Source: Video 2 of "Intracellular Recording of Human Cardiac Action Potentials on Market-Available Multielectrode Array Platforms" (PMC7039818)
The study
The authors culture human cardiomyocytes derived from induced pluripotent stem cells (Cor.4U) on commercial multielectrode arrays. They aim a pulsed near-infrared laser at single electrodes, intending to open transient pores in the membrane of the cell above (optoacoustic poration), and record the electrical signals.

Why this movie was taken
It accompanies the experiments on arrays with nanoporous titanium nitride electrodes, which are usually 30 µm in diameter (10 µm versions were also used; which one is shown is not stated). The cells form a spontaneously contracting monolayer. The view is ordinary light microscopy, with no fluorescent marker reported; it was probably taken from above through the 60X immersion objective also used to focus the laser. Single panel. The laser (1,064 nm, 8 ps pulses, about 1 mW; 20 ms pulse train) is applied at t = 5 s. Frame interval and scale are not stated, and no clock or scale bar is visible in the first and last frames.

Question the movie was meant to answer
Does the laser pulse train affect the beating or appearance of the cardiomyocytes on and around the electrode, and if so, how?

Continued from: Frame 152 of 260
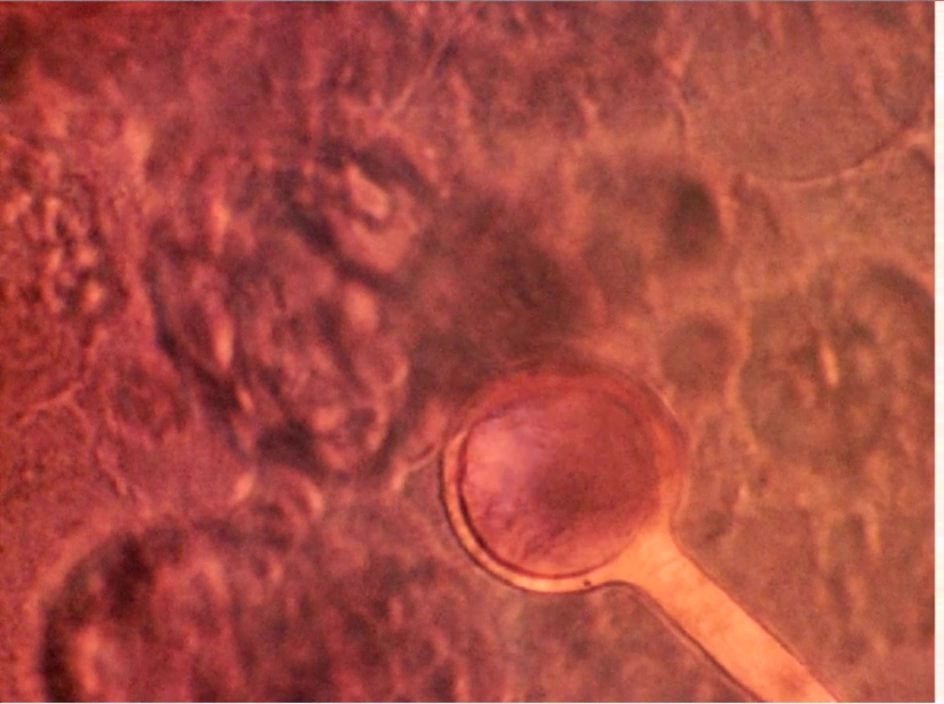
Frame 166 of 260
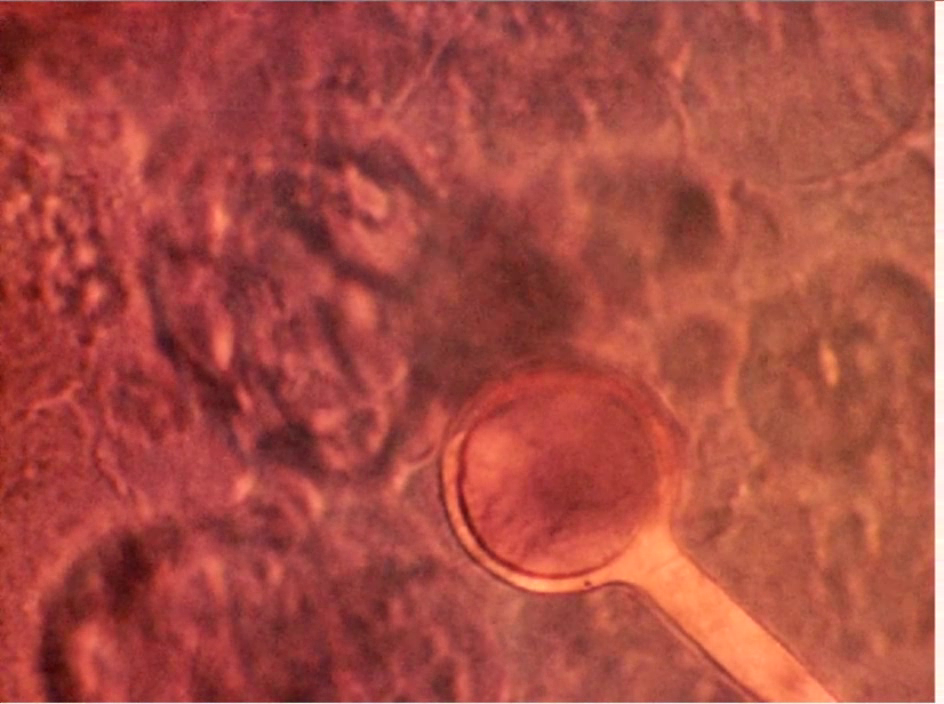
The cardiomyocytes fire and contract again after the pulse train, so pacing, conduction and excitation–contraction coupling have survived in the cells around the electrode. They stay relaxed through about frame 157, shorten over frames 158–161 and peak near frame 163. By now the broad cell's border is starting to return, so relaxation is under way.

The beat starts about a third of a second after the laser, probably too late for direct triggering by ions leaking through pores. It comes 18–19 frames after the previous one, the baseline interval, so the pacemaker seems not to have been reset.

One difference is possible: across the electrode, the broad cell's border and the small round cell move about 15% less than their average in earlier beats. Weaker pulling by the targeted cell could cause this, but a single beat, focus or frame timing could too.

The glow has cleared from the electrode, revealing no bleb or gap over it and no retraction at its rim.

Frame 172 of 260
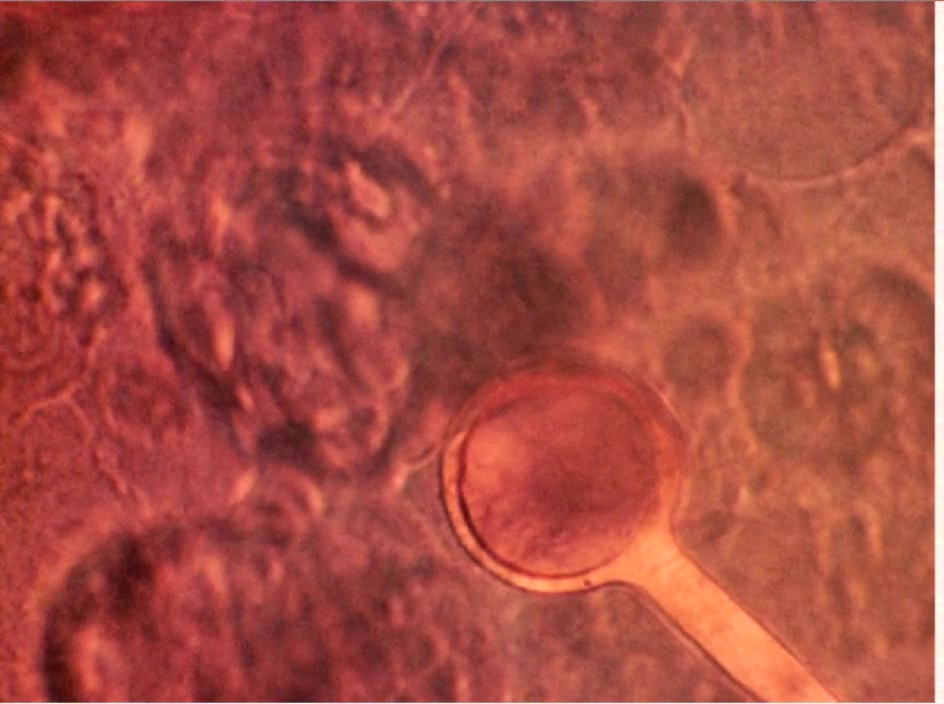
The cardiomyocytes relax from the first full beat after the pulse train, so cells around the target can still end a contraction as well as start one. Across the electrode, the broad cell's border is sharp by now, and the small round cell and its neighbour's streak have returned to their usual resting places. The granules beyond the thick mass also become clearer. The recovery is slower than the onset, as expected when calcium is pumped back into the sarcoplasmic reticulum and out through the sodium–calcium exchanger.

Next to the target, recovery looks slightly incomplete. The nearest edge of the thick mass and the tissue over the struck half of the electrode settle a little closer to the laser spot than at the same phase before the pulse, by under 1% of the electrode's width. This first sign is small, but it is larger than the beat-to-beat scatter seen earlier. A local calcium leak leaving some crossbridges engaged is one guess; a change in cell height or attachment is another.

No bleb or rim retraction has developed.

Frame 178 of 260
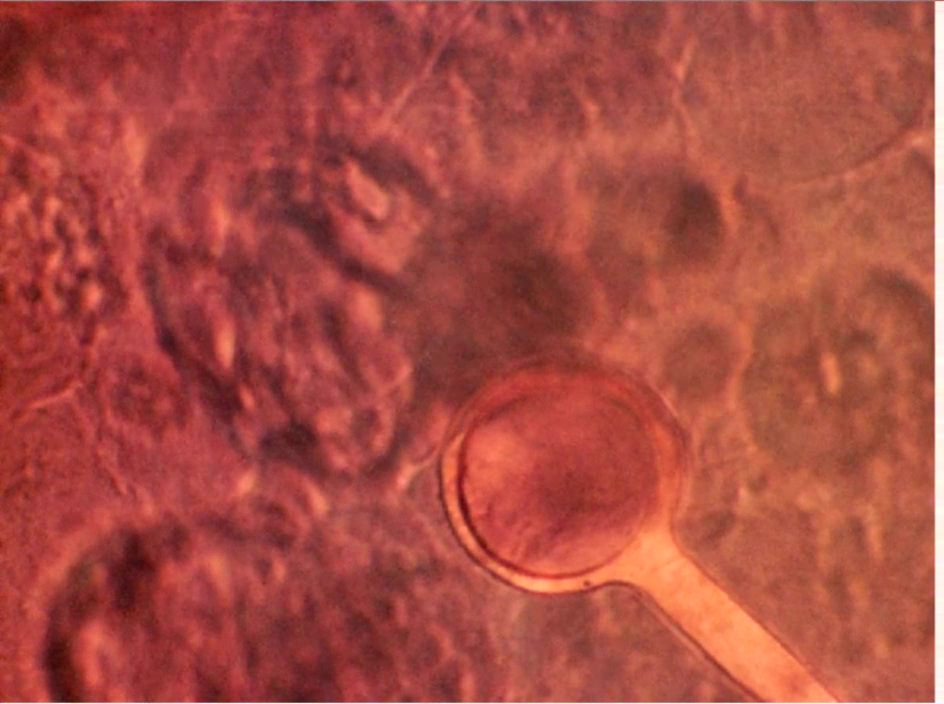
The cardiomyocytes start their second beat after the pulse train, so the pacemaker has recharged and the coupled cells around the target respond again. They rest through about frame 176, begin to shorten at 177 and are about halfway there now. Across the electrode, the broad cell's border fades and its neighbour's bright streak shifts. In the thick mass the edge nearest the electrode is pulled toward it, and the fine cell borders beyond it blur, while the electrode rim hardly moves. This fast onset after a quiet pause fits a new action potential and calcium release.

The beat comes about 19 frames, or 0.63 s, after the last one, within the baseline range. Any extra depolarising leak has not visibly driven the local rhythm faster.

Until this beat began, tissue around the laser spot stayed slightly drawn toward it instead of easing back. The local change therefore lasts through the whole resting phase, which argues against simply slow relaxation. No bleb or retraction appears at the electrode.

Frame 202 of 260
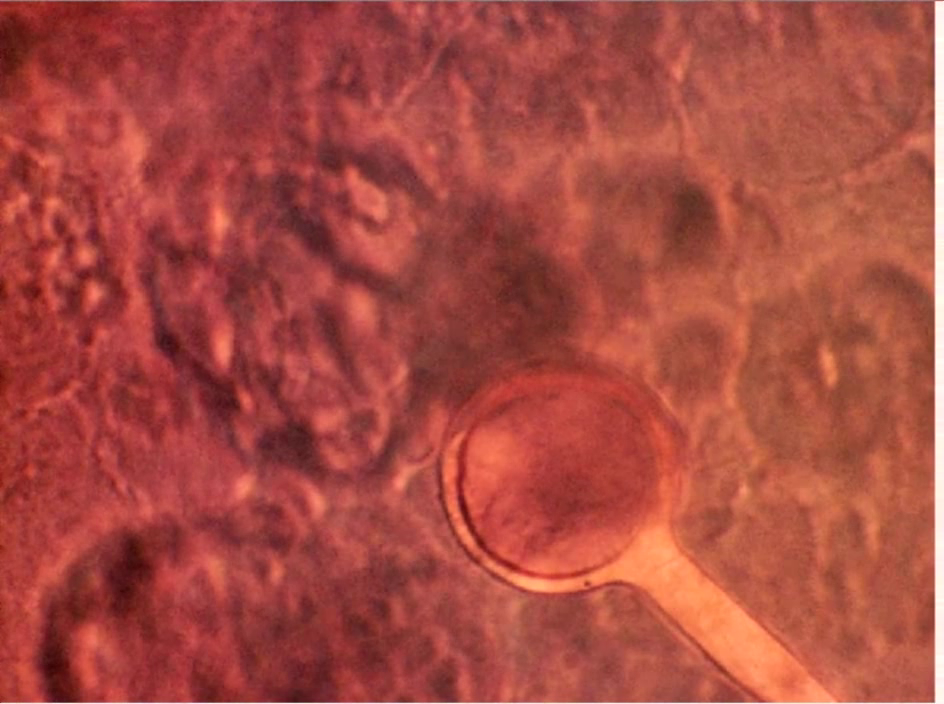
The cardiomyocytes relax, fire a third beat after the pulse train and are already relaxing from it, so the local rhythm holds about 1.8 s after the laser. The broad cell's border is clear again by about frame 191, fades around frames 196–197, and is beginning to return now. The interval is 18–19 frames, about 0.6 s, matching baseline.

Around the target, however, the resting shape is changing. In the pause before this beat, strands between the thick mass and the electrode, the mass's near edge and the tissue over the struck half all lie closer to the laser spot than in the previous pause, while the cells across the electrode return to their usual rest. During contraction the mismatch becomes smaller. The region therefore seems to re-lengthen incompletely between beats, as if some local tension remains. Calcium entry through pores is a plausible cause; stiffening or altered attachment would look similar.

No bleb or gap shows at the electrode. Pacing and local mechanics have thus separated: the rate is normal although the target's surroundings are not.

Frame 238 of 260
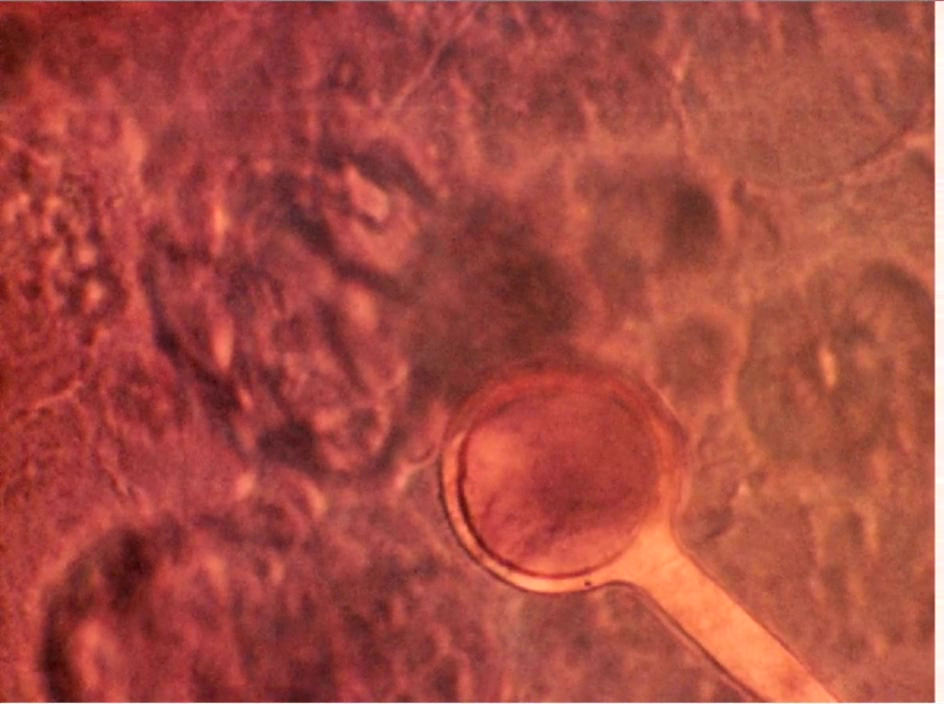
The cardiomyocytes keep the same beating rhythm about 3 s after the pulse train, but the tissue around the target is increasingly drawn in. Beats start near frames 214 and 233, 18–19 frames apart, and the cells are now just past the peak of the second.

In the pauses before these beats, the strands and mass edge beside the electrode rest about 1.5% of its width closer to the laser spot than before the pulse, roughly half a micrometre if this is a 30 µm electrode. Tissue over the electrode is shifted the opposite way, toward the same spot. Because both sides converge while the rim stays put, stage drift is a poor explanation. In rat heart cells, membrane disruption raises calcium and causes myosin-driven hypercontraction [PMC8484475]; a milder, local version could act here, but calcium was not imaged.

Coupling may protect the rhythm. Current leaking into one cell would be shared among neighbours, and raised calcium can contribute to closing connexin-43 junctions in stressed cells [PMC3607587]. No bleb or gap appears at the electrode.

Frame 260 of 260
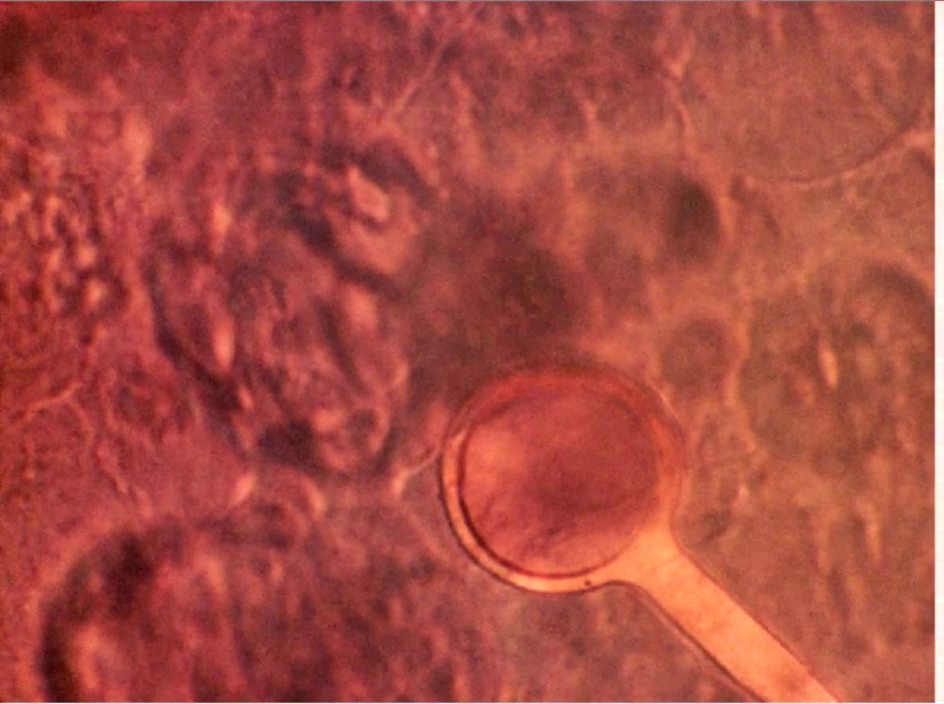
The cardiomyocytes finish one beat, fire another on schedule and are relaxing when the movie ends, about 3.7 s after the laser. The broad cell's border across the electrode is sharp around frame 249 and has softened by frame 253. The new beat comes about 18 frames after the last, matching the pre-laser pace. The border is now clearing again and the small round cell sits farther from the electrode, as expected when calcium is removed and crossbridges detach.

The pulse train has not changed the rhythm, but its target zone has not returned to normal. In the last pause, around frame 248, tissue on both sides of the laser spot was still drawn toward it, about as much as one beat earlier, so the change seems to have levelled off. The likeliest reading is a persistent local tension or shape change in the struck cell, pulling on its neighbours. No bleb, gap or detachment appears.

Whether pores opened is not shown. That would need an intracellular-like electrode signal or dye entry, and calcium imaging would test the leak.

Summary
The human iPSC-derived cardiomyocytes contract as one spontaneous rhythm. In such layers, pacemaker depolarisation spreads through gap junctions and calcium entry triggers further release, engaging myofilaments; calcium removal lets them relax. Here each beat appears on both sides of a nearly fixed electrode as a quick shortening over about four frames and a slower return over about eight.

There are 14 beat onsets, 18.4 frames apart on average. If the flash at frame 148 marks 5 s, the movie runs near 30 frames per second and the rate is about 98 beats per minute. The pulse arrives nearly 0.3 s into a beat, as relaxation begins. The cells are nearly relaxed by frame 152 (5.1 s), contract again near 158–159 (5.3 s), and keep the same interval to the end (8.7 s). Meanwhile, the resting tissue around the laser spot is drawn slowly toward it.

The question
For beating rate the answer is clear: the pulse train has no visible effect. Intervals average 18.5 frames before the pulse and 18.4 after, with no missed, added or reset beat.

For appearance the answer is that a small, local and lasting change follows the pulse. Before the pulse, resting positions around the target repeat closely from beat to beat. From the second pause afterwards (about 0.8 s), the strands, the near edge of the thick mass and tissue over the electrode converge on the laser spot. The shift grows to about 1.5% of the electrode's width beside it and levels off by about 3 s. Cells across the electrode keep their resting places, and the rim stays still. A companion movie of spontaneous beating on another electrode shows no such convergence, though it is short.

The cause is not shown. Incomplete local relaxation from calcium entry is the likeliest guess; altered stiffness, attachment or cell height are alternatives. No bleb or gap appears, and unlabelled imaging cannot show poration. There is one trial, followed for under 4 s.

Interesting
First, the drawn-in tissue is most displaced between beats and comes closer to its earlier shape during contraction, as expected if the struck zone stays partly shortened. Membrane disruption causes calcium-dependent, myosin-driven hypercontraction in rat heart cells [PMC8484475], and local pressure on healthy ones triggers calcium release confined to the site [PMC4983655]. By contrast, work on similar electrodes argues that tight sealing prevents leakage through the pores [PMC8564419]. Calcium imaging with a myosin inhibitor and sham pulses would decide.

Second, across the electrode, peak movement in each beat after the pulse averages about 13% less than before in two tracked structures, although their rest is unchanged. The struck cell may pull less on its neighbours, but focus and repeated frames make this uncertain. Higher frame rate and repeated trials would test it.

Third, the pulse falls at the start of relaxation, so a refractory membrane could hide a triggered beat. However, 1 mW was also reported to be near the limit for poration without stimulation on nanoporous metals [PMC8564419]. Pulses at set phases with voltage imaging would separate these.

Fourth, the thick mass deforms with the layer but lags it: its cleft is shortest well into relaxation. This suggests passive, viscoelastic tugging, though slow-contracting cells would look similar. Troponin and connexin-43 staining would tell them apart.

